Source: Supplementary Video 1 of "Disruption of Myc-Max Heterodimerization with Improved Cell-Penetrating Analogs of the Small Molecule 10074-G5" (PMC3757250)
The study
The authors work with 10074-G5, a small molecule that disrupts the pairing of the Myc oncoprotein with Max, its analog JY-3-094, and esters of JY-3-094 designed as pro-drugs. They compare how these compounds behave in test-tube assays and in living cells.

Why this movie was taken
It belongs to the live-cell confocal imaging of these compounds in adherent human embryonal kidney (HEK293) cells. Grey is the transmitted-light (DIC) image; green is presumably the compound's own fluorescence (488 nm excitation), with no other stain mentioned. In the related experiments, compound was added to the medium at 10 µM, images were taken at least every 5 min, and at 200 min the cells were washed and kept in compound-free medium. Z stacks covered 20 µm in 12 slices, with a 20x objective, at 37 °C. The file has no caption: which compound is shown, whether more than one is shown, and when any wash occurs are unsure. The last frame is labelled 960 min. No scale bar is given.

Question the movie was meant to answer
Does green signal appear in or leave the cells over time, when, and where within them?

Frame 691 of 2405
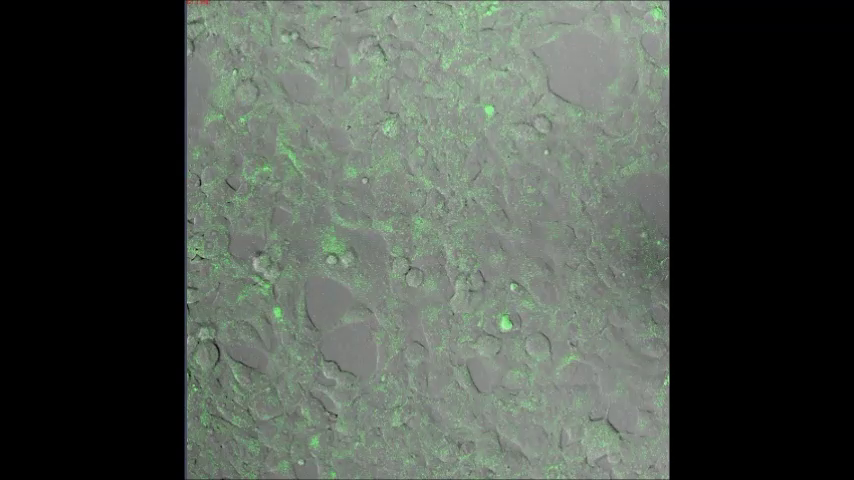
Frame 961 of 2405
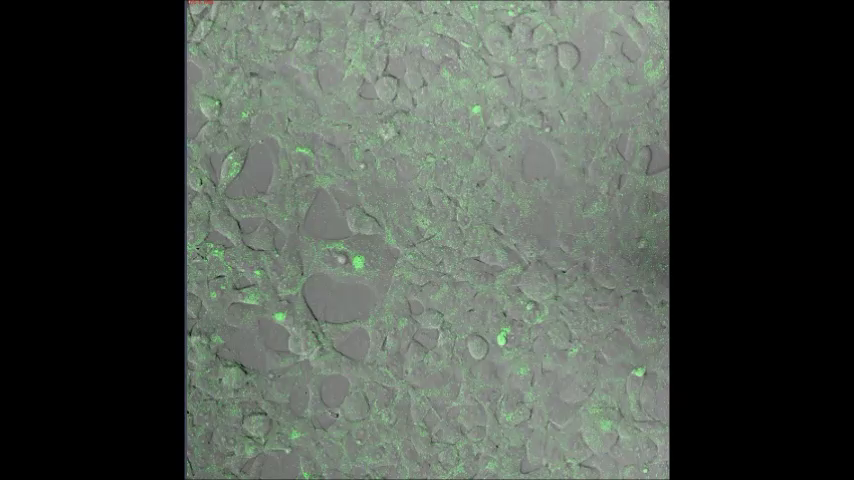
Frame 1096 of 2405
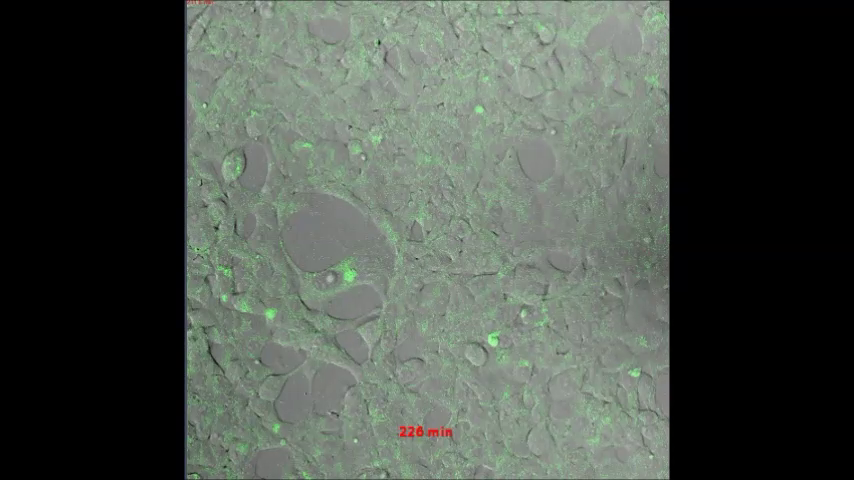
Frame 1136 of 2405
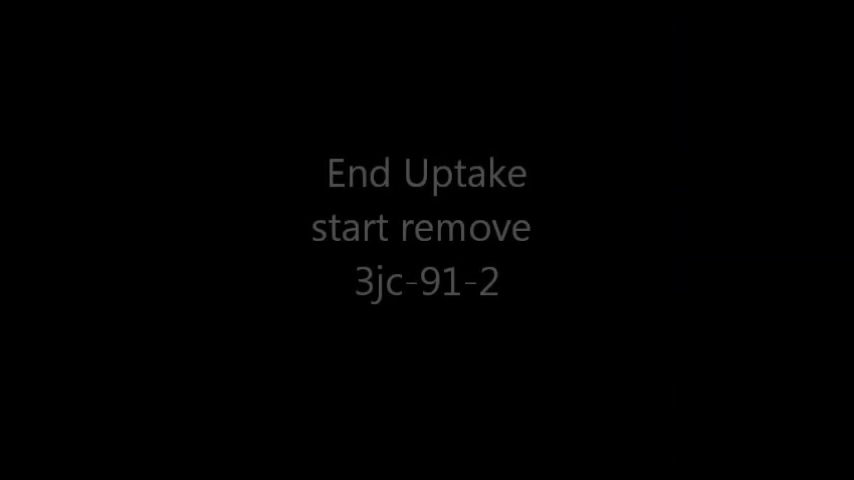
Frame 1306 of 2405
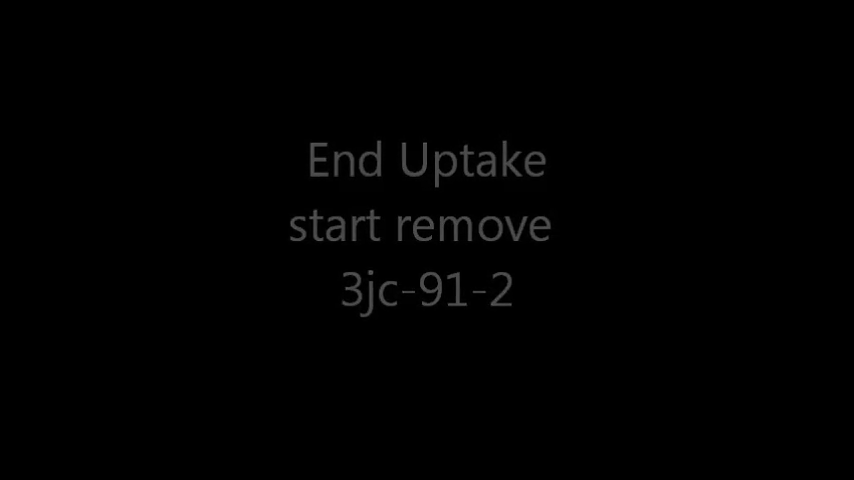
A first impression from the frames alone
Gaps keep opening while compound is present, then all close soon after removal. Frames show new smooth-edged gaps opening in a nearly continuous sheet from about frame 571 to 1096. A retraction follows around the wash (frame 1381), and the gaps are almost fully closed by about frame 1531. The sheet then stays closed to frame 2306. Established knowledge: actomyosin tension and weak adhesion open holes in epithelial-like sheets, and crawling or relaxation closes them. Inference: 3jc-91-2 may reversibly shift the sheet toward contraction or weaker adhesion, an acute effect probably too fast to need Myc-driven transcription. Against a simple drug effect, a few gaps existed before dosing, and the largest early gap closed while compound was present (frames 691 to 811). Fresh medium, serum, temperature or growth in cell number could also explain closure.

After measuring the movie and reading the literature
Gaps turn over in drug, close after wash
In one dish, bare holes in a sheet of human kidney cells opened and closed while the Myc inhibitor pro-drug 3JC-91-2 was present, and all five large holes seen just after the wash filled within about 105 minutes, but no mock-treated dish was filmed, so the cause is untested.

The cause is untested: one dish, one wash, no vehicle or mock-wash imaging. What can be judged is the behaviour of the sheet.

The bare holes are real. Their edges move smoothly and cells cross and cover them. The claim that gaps keep opening is too strong. Of eight named gap sites, three closed or nearly closed while 3JC-91-2 was present, two opened and then shrank, and three opened late and were still open at the wash. Detected area was 1.0% of the field in the single pre-dose image, 2.7% at 51-136 min and 2.3% at 141-226 min. That is turnover around a plateau. Even the rise over baseline disappears with absolute thresholds.

After the wash the behaviour changes. All five large holes present at 1 min filled: the right one by about 61 min, the lower-left pair by about 76-86 min and the central pair by about 106 min. Detected area fell from 4.7%, a single image, to 0.3% by 66-91 min. A search of the frames from about 90 to 750 min found two smooth regions above 1000 px, and both look like flat cells. Area values are soft because contrast and focus shift at the wash, and a looser threshold that counts flat cells falls later.

One retraction has a simpler reading. The cell bridging the central holes rounds, becomes lobed and re-spreads over about 40 min, like a dividing cell; that is inferred from one cell. Retraction before division is established.

I favour ordinary gap turnover plus filling by spreading, perhaps helped by fresh medium. The sheet was plated at 60-80% confluence, so filling is expected, although five of five closing after one wash suggests that the wash mattered. It changed drug and medium together. Figure 3 insets show gaps with several esters, but also gap-like areas with 10074-G5 and 3JC-91-5, and are chosen crops.

The paper plots fluorescence only. A later paper from the group reports ATP loss from Myc inhibitors from about 16 h, much slower. Spontaneous monolayer holes are known. Only the description in this dish is left as new.

A separate warning: the closing '960 min' picture is the pre-dose image reused (correlation 0.87), so it is no endpoint. The decisive test is gap area in vehicle and inactive-analog dishes with an identical mock wash, plus a wash that keeps compound present.

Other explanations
1. Reversible 3JC-91-2 effect on contraction, adhesion or spreading: about 20%. For: relative-threshold area rises from about 1% to 2-3% in the first hour; filling follows removal. Figure 3 insets of 3JC-91-2, 3JC-91-7 and SF-4-017 show gaps. Against: one baseline image; the rise vanishes at absolute thresholds; the largest early gap closes in compound; gap-like areas are also in the 10074-G5 and 3JC-91-5 insets; insets are chosen crops; no vehicle.
2. The wash or fresh medium (serum, pH, temperature, mechanical disturbance) as sole driver: about 15%. For: single-image area peak and strand loss at 1-11 min, then recovery. Against: opening and turnover preceded the wash. It cannot be separated from rival 1 here.
3. Focus, contrast or display change as the whole effect: about 5%. For: relief and green covary in uptake (r = 0.83; 0.66 in low-green pixels), and scaling changes at frame 1321. Against: hole edges move and cells cover bare areas.
4. Myc-dependent transcription: not tested; not needed.

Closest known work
Nearest opened: PMC3757250 (source): same compound, cells and wash; reports fluorescence uptake and loss, not gaps. PMC4599242 (opened): same lab, includes 3JC-91-2 and 3JC-91-7; Myc inhibitors lower ATP from as early as 16 h in HL60 and lung cancer cells; slower, and no sheet mechanics in the passages read. PMC13469578 (opened in passages): model of spontaneous monolayer holes that close or persist, citing MDCK work on soft gels; same kind of event, no drug, other cells and substrate. PMC6122981 (opened in passages): retraction and rounding before division, like the bridging cell. Not opened: PMC10008632 (contractile holes in smooth-muscle sheets), PMC4696517 (mitotic rounding under confinement). Left as new: only the description of gap turnover and post-wash filling in this dish; the searches found no report of it for these compounds.

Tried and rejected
Net gap growth throughout uptake: rejected. Single-gap tracks: a guide only; two gaps merged, one was lost, and outlines also fell on flat cells. Fixed debris as focus gauge: spoiled by drift. Overall relief as a contraction measure: rejected, covaries with green and focus. Late reopening: searched over the frames from 1511 to 2306; two detections above 1000 px, both look like flat cells. Frame 2311 as a 960-min endpoint: rejected as a reused pre-dose image. Protonophore/ATP mechanism and HEK293 wash retraction: nothing found on these compounds. Could not be run: vehicle, mock wash, wash with compound kept.

